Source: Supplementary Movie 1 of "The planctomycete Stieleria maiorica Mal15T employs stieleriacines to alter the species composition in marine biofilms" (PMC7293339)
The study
The authors isolated a marine planctomycete bacterium, Stieleria maiorica strain Mal15, from sediment off Mallorca. It makes small molecules, N-acylated tyrosines called stieleriacines. They test what the purified main compound, stieleriacine A1, does to the producing strain and to other marine bacteria.

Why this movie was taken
It is the solvent control for a companion movie in which stieleriacine A1 is added. Mal15 cells from a 72 h culture were held (elastically trapped) in a CellASIC ONIX microfluidic chamber at 28 °C under a constant flow of M1H NAG ASW medium with 3.3 µl acetone and no added stieleriacine. The flow carries away compounds the cells secrete. Single panel, phase contrast, no fluorescent marker. Images were taken every 10 min for 32 h; a clock in hours is printed at the upper right. Scale bar 5 µm. The large dark squares in a regular array are not described in the paper.

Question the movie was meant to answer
Without added stieleriacine, when, if at all, do individual cells start to divide, and how does their growth proceed over the recording?

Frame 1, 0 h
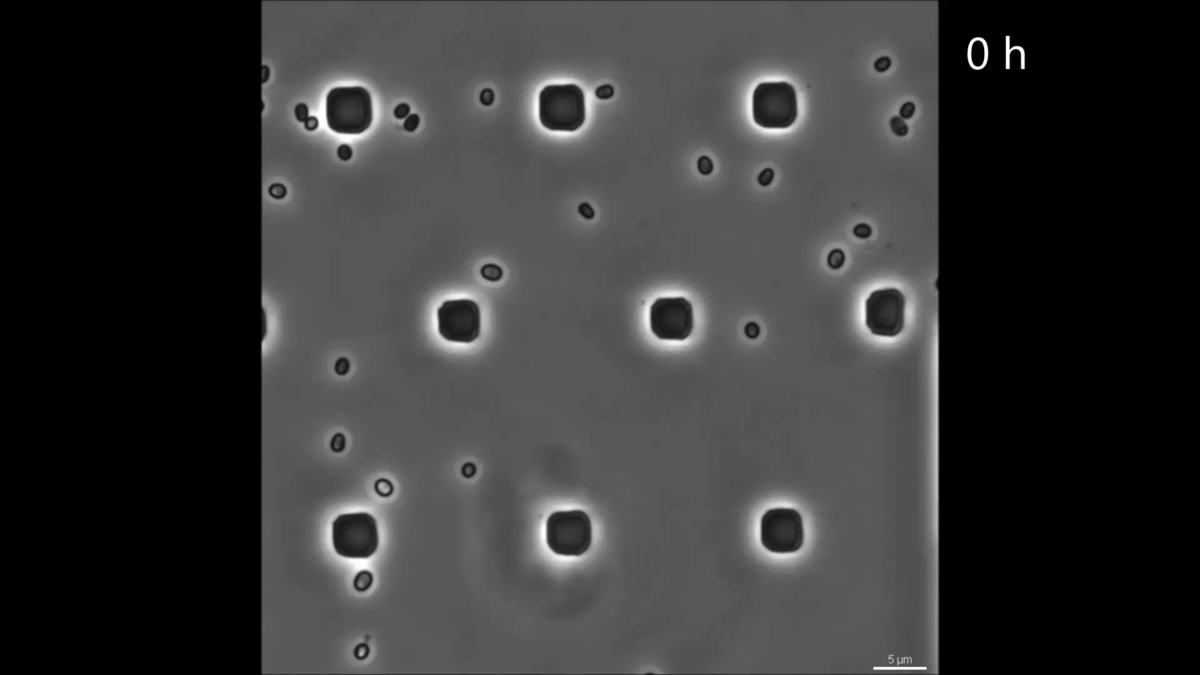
These Mal15 cells are probably in stationary phase or just leaving it, since they come from a 72 h culture and have only now met fresh, flowing medium. About two dozen ovoid cells, roughly 1.5 to 2 µm long, lie scattered singly or in a few touching pairs, and none carries an obvious small bud.

Planctomycetes such as Stieleria are known from other work to lack FtsZ and to divide by polar budding: a mother grows a daughter from one pole, which enlarges before it separates. Before that, a starved cell must rebuild its ribosomes, precursors and energy supply, which takes up the lag phase. The flow supplies N-acetylglucosamine but washes away whatever the cells secrete, including their own stieleriacines, so this control asks how long lag lasts and how growth proceeds without that accumulated signal.

Most cells look dense in phase contrast, consistent with intact cytoplasm. A few have pale centres inside a dark rim, perhaps from lost dry mass or a different focal height, so their viability is uncertain. The touching pairs could be late mother–bud pairs or cells stuck together; one frame cannot decide. The square blocks are probably the chamber's supporting pillars.

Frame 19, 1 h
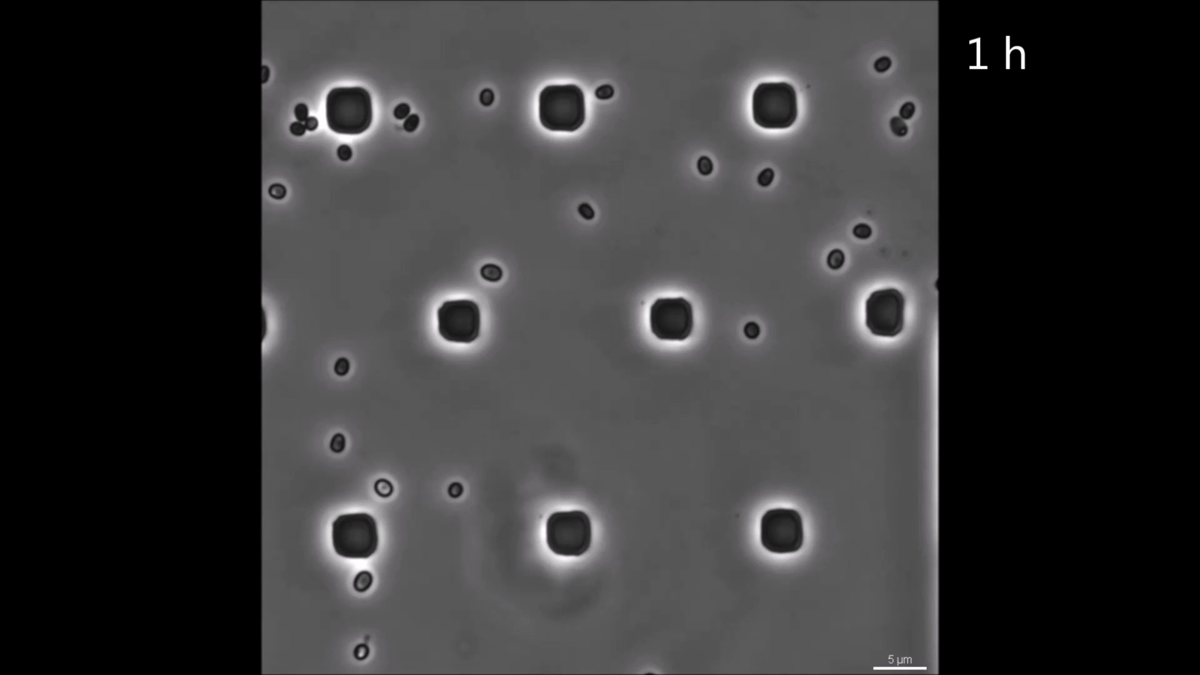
The population is still in lag as far as division goes, and no bud appears at any pole, but the first trace of growth may already be there. Several dense cells, such as the lone one beside the middle pillar, cover about 4 to 7% more area than at the start, while the pale cells change by 3% or less. Fresh N-acetylglucosamine is probably being spent mainly on rebuilding ribosomes, enzymes and precursors, which enlarges a cell only slightly at first.

The one new cluster comes from movement, not division. A dense cell lying at the edge of the field creeps inward by a few micrometres and comes to rest against the pair beside the nearest pillar, making a trio. A small cell elsewhere shifts about 2 µm the other way. Planctomycete daughters in other species can swim with a flagellum, but swimming is typically many micrometres per second, so loosely trapped cells being nudged by local flow is more likely. The arrival shows that touching cells need not be mother and bud.

The pale cells look slightly greyer inside, but a small focus shift could explain that.

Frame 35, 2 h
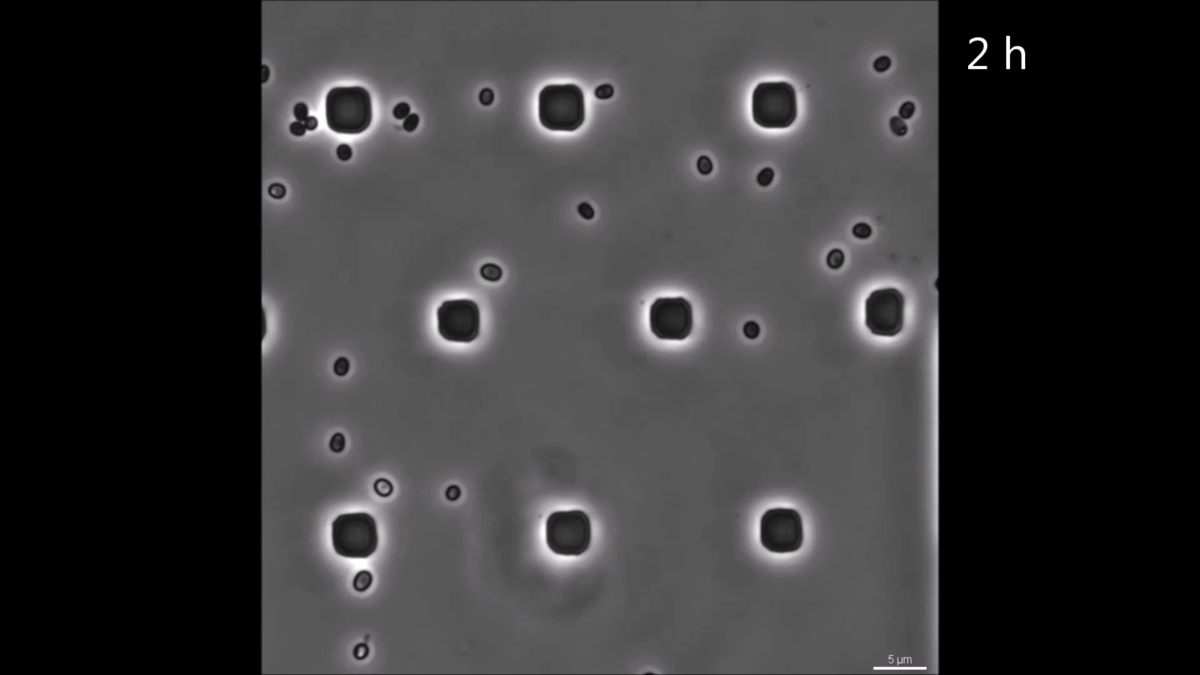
The cells are now growing, although none has put out a bud and the cell count does not change. Most dense cells cover about 8 to 16% more area than at the start, roughly half of it gained in this hour, while most pale cells hold within about 4%. The lone cell beside the middle pillar and the one below the first pillar both swell this way and look denser inside. Biosynthesis has therefore restarted within two hours of meeting fresh N-acetylglucosamine; the lag that remains is a delay before budding, not an absence of growth.

Growth is uneven. In the touching pair on the far side of the first pillar, one partner gains about a fifth in area and the other only about 5%. Both are already adult-sized, so they look like two adults at different stages of recovery rather than a mother with a bud.

The one mover is the same small cell that shifted before. It slips only a few tenths of a micrometre early in the interval and then stays put, which fits a loosely held cell settling under the flow better than swimming. The pale cells neither regain density nor fade clearly, so nothing yet shows whether they are alive.

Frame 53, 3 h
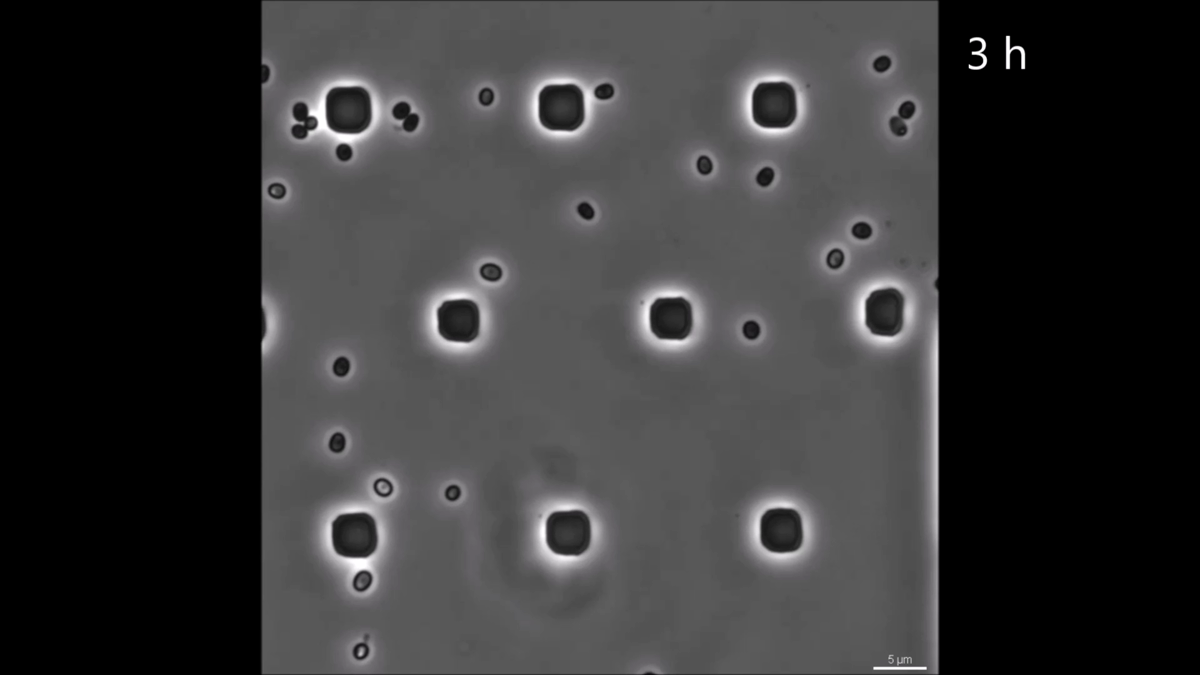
Growth continues ahead of division: the faster dense cells are now about 20 to 30% larger in area than at the start, gaining roughly a tenth per hour, and still no pole carries a bud. The lone cell beside the middle pillar has gone from about 1.65 to 2.1 µm². These ovoid cells are swelling and their interiors are growing denser. They are probably laying down the ribosomes, envelope and DNA that a mother needs before she can supply a daughter. The pale cells mostly hold within about 5%, so swelling marks the active cells.

In the trio beside the pillar, the upper dense cell grows, while the dense cell that drifted in earlier slides about 0.3 µm away from it and stays against the small, paler cell. The sliding cell shows no clear growth and the small cell has not visibly swollen, so it is probably being nudged by the flow.

A small dense cell between the first two pillars has gained only about 6%, so recovery from starvation is already uneven. The pale cells show no clear recovery of density and no lysis.

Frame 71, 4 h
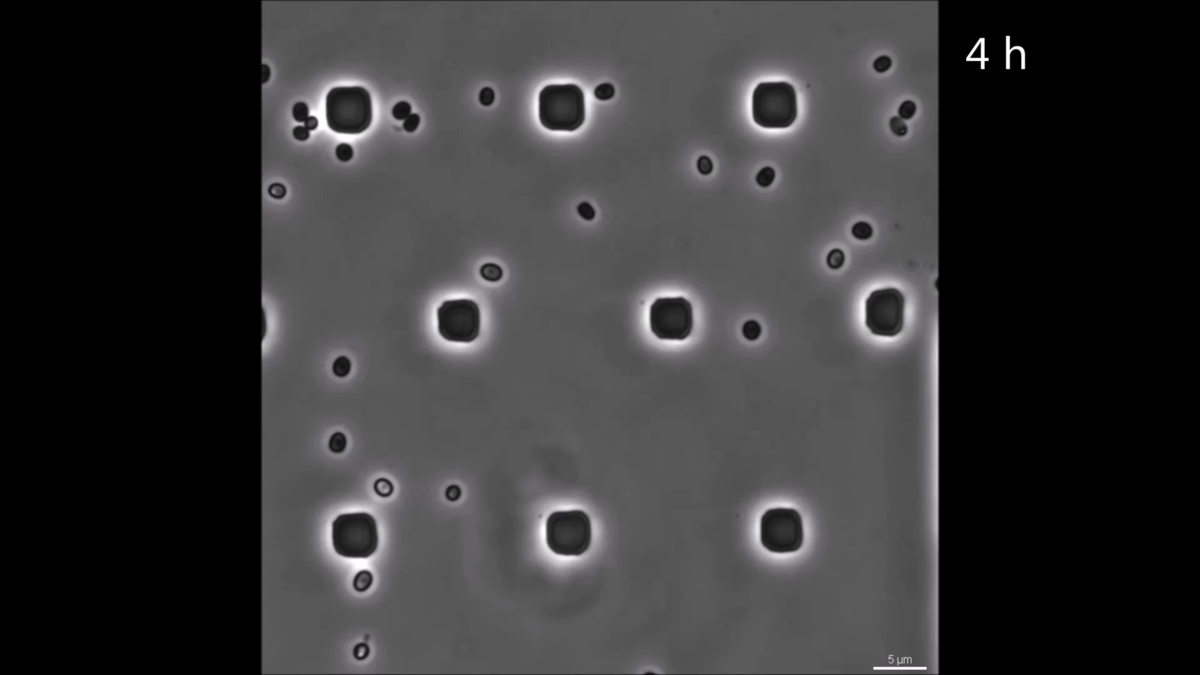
The dense cells keep swelling through the fourth hour and no polar bud has appeared, so the population is growing without yet dividing. The faster cells are now about 30 to 45% larger in area than at the start; the lone cell beside the middle pillar has lengthened from about 1.5 to 1.8 µm and widened from 1.4 to 1.7 µm. Planctomycete mothers keep their own body and build a new one at the pole, so this swelling probably restores the starved mother to working size before she starts a daughter. Slower dense cells have gained only about 15 to 25%.

In the trio beside the pillar, the upper cell continues to grow, whereas the dense cell that slid earlier stays within about 0.2 µm of its place and does not enlarge. The small, paler cell between them has not swollen either, which favours passive settling over a neighbour being pushed aside by growth.

The pale cells neither lyse nor clearly regain density, and most have kept their size, so they could be dormant, damaged or dead. Because they share the field and focus with the growing cells, their steadiness also shows that the swelling is real.

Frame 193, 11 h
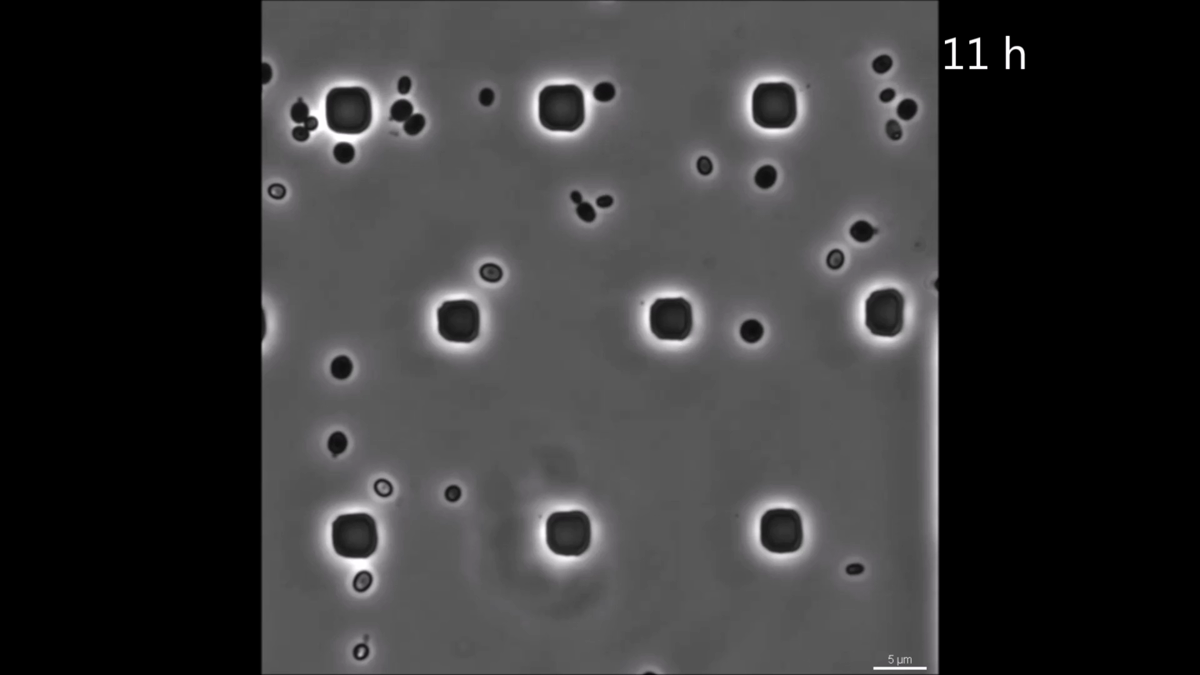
The dense Mal15 cells, already swelling for hours, now begin to divide by polar budding. Many reach about 2 µm across before they bud, some having nearly doubled in area, so mothers rebuild their own mass first. The first buds appear at about 6.4 h on the upper trio cell and on a cell low on the same side; by 9 h eleven mothers have budded, and a twelfth follows at about 10 h. Exit from lag is thus spread over several hours.

A bud stays attached for about 1.2 to 2 h and grows to roughly 1.5 µm long before it separates. The mother keeps her place, while the slimmer daughter slips out of the trap and often vanishes, by flow or perhaps flagellar swimming. The visible count therefore underestimates reproduction. Three early mothers carry a new small bud at the same pole by 11 h, about 4.5 h after their first one appeared and 3 h after they released it, suggesting that this pole retains the budding machinery.

Both dense cells on the far side of the first pillar budded separately, so that pair was two adults. A small dense cell between the first two pillars swelled slightly, darkened and stopped. The dense cell that joined the trio and the pale cells remain without buds, so they are probably dormant or dead.

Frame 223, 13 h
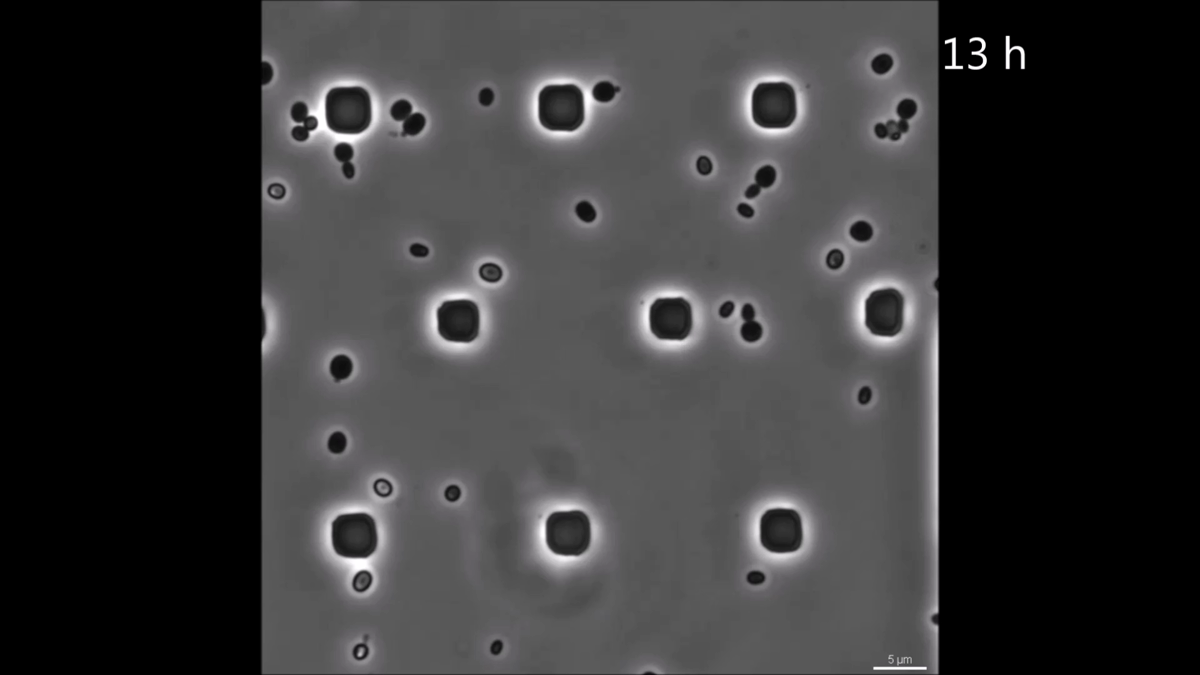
Budding is now steady, and most mothers that left lag are putting their growth into daughters rather than into further enlargement of themselves. Three mothers that carried tiny buds at 11 h (one in the trio by the first pillar, one near the far edge, one low on the opposite side) grew them into ovoid daughters and released them at about 12.4 h. Bud growth therefore takes about 1.4 h here, much as in the first round.

Other mothers began in between: those below the first pillar and beside the middle pillar now hold large daughters, while the cell next to the second pillar has only a small bud. The cycles remain unsynchronised.

One attempt fails. The mother just above the low cell, which had already released one daughter, starts a second bud at the same pole near 12 h, but within about half an hour only a speck is left and she goes on swelling. Her bud probably aborted, leaving her growth nowhere to go but into herself.

More small free cells lie between the pillars, each visible only briefly at any one spot. They are probably released daughters moving by flow or flagella, since they slip through a trap that holds the larger mothers. None has clearly budded yet, consistent with a maturation period. Most pale cells remain inactive.

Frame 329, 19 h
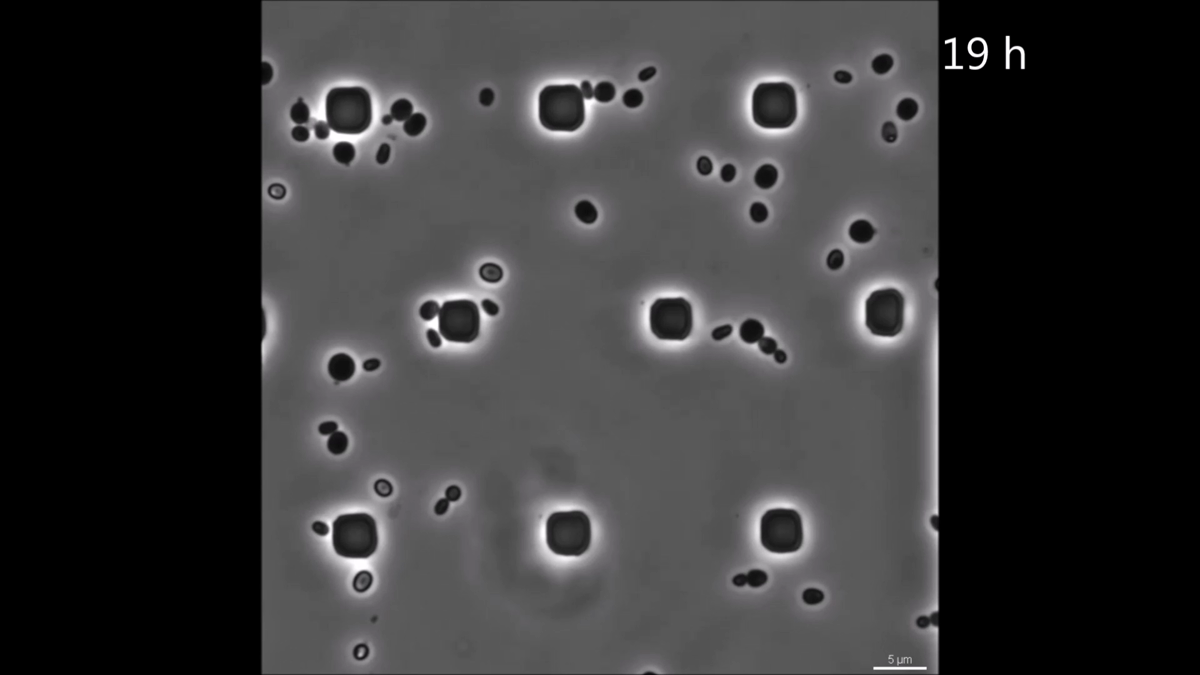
Mothers keep reproducing by budding, and some settled small cells are now maturing into adults. The mother below the first pillar and one near the far edge each start a daughter at about 15.2 h, release it at 16.7 h and begin again at the same pole near 19 h. A full cycle therefore takes about 4 h, 1.5 h with a visible bud and nearly 2.5 h without, probably while the mother rebuilds her reserves and copies her chromosome. A slow cell near the upper far edge joins in with its first bud at about 13 h.

Beside the middle pillar, a small cell, probably a retained daughter, lodges against the mother at about 13 h and bears its own bud by 17.4 h, while the mother goes on budding from her usual pole. A small cell that settled below the lower third pillar takes a similar 4.7 h. First budding thus comes later than an adult's next one, because the daughter must first swell and round up.

The mother whose bud failed swells from about 2.2 to 2.5 µm while the speck at her pole stays unchanged. The small, paler trio member darkens near 14 h, then fades and is gone by 19 h, so it probably lysed. One pale cell near the far edge turns denser without growing, which need not mean recovery.

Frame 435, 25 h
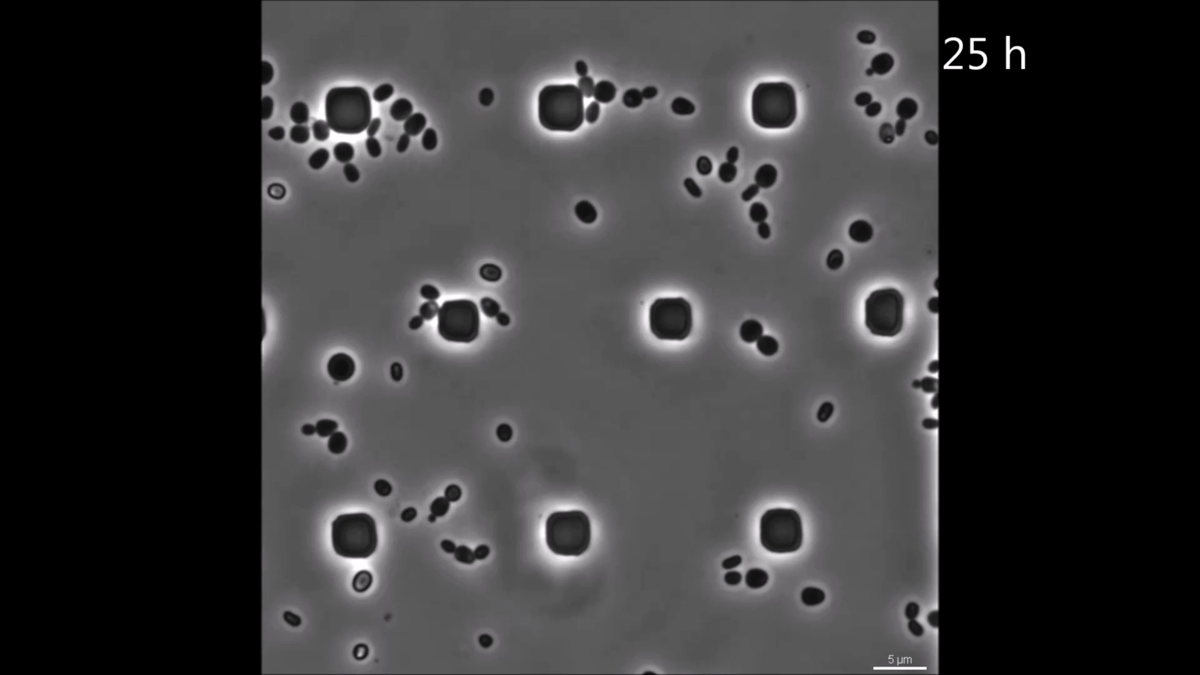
Growth is now becoming multigenerational, because daughters that stay in the trap mature and reproduce. The visible population, with attached buds, rises from about 48 to 80, still an undercount of births since many small cells pass through and disappear, although some arrive from elsewhere.

Beside the left pillar of the middle row, a small cell settled by 19 h slowly swells, then starts a polar bud near 24 h that is already large by 25 h. The cell settled earlier on the pillar's other side first buds at about 20 h. Both take nearly 6 h from settling, longer than an adult's roughly 4 h cycle, probably because a daughter must first gain mass. The daughter retained by the middle pillar has nearly reached its mother's size and has released further offspring.

A sleeper also wakes: the lower dense cell of the trio, with no net growth for most of a day, swells from about 20 h and puts out its first bud at 23.3 h. Around the first pillar, several offspring now stay beside the adults, probably held by crowding or adhesion. In the lower field, a newly settled cell grows a bud at one end while another arriving cell rests against the other.

The very large mother has stopped swelling and still has only a speck, consistent with blocked budding. Most pale cells remain inert; one above the lower-left pillar darkens gradually within an unchanged or slightly shrinking outline, so its contents are changing without growth.

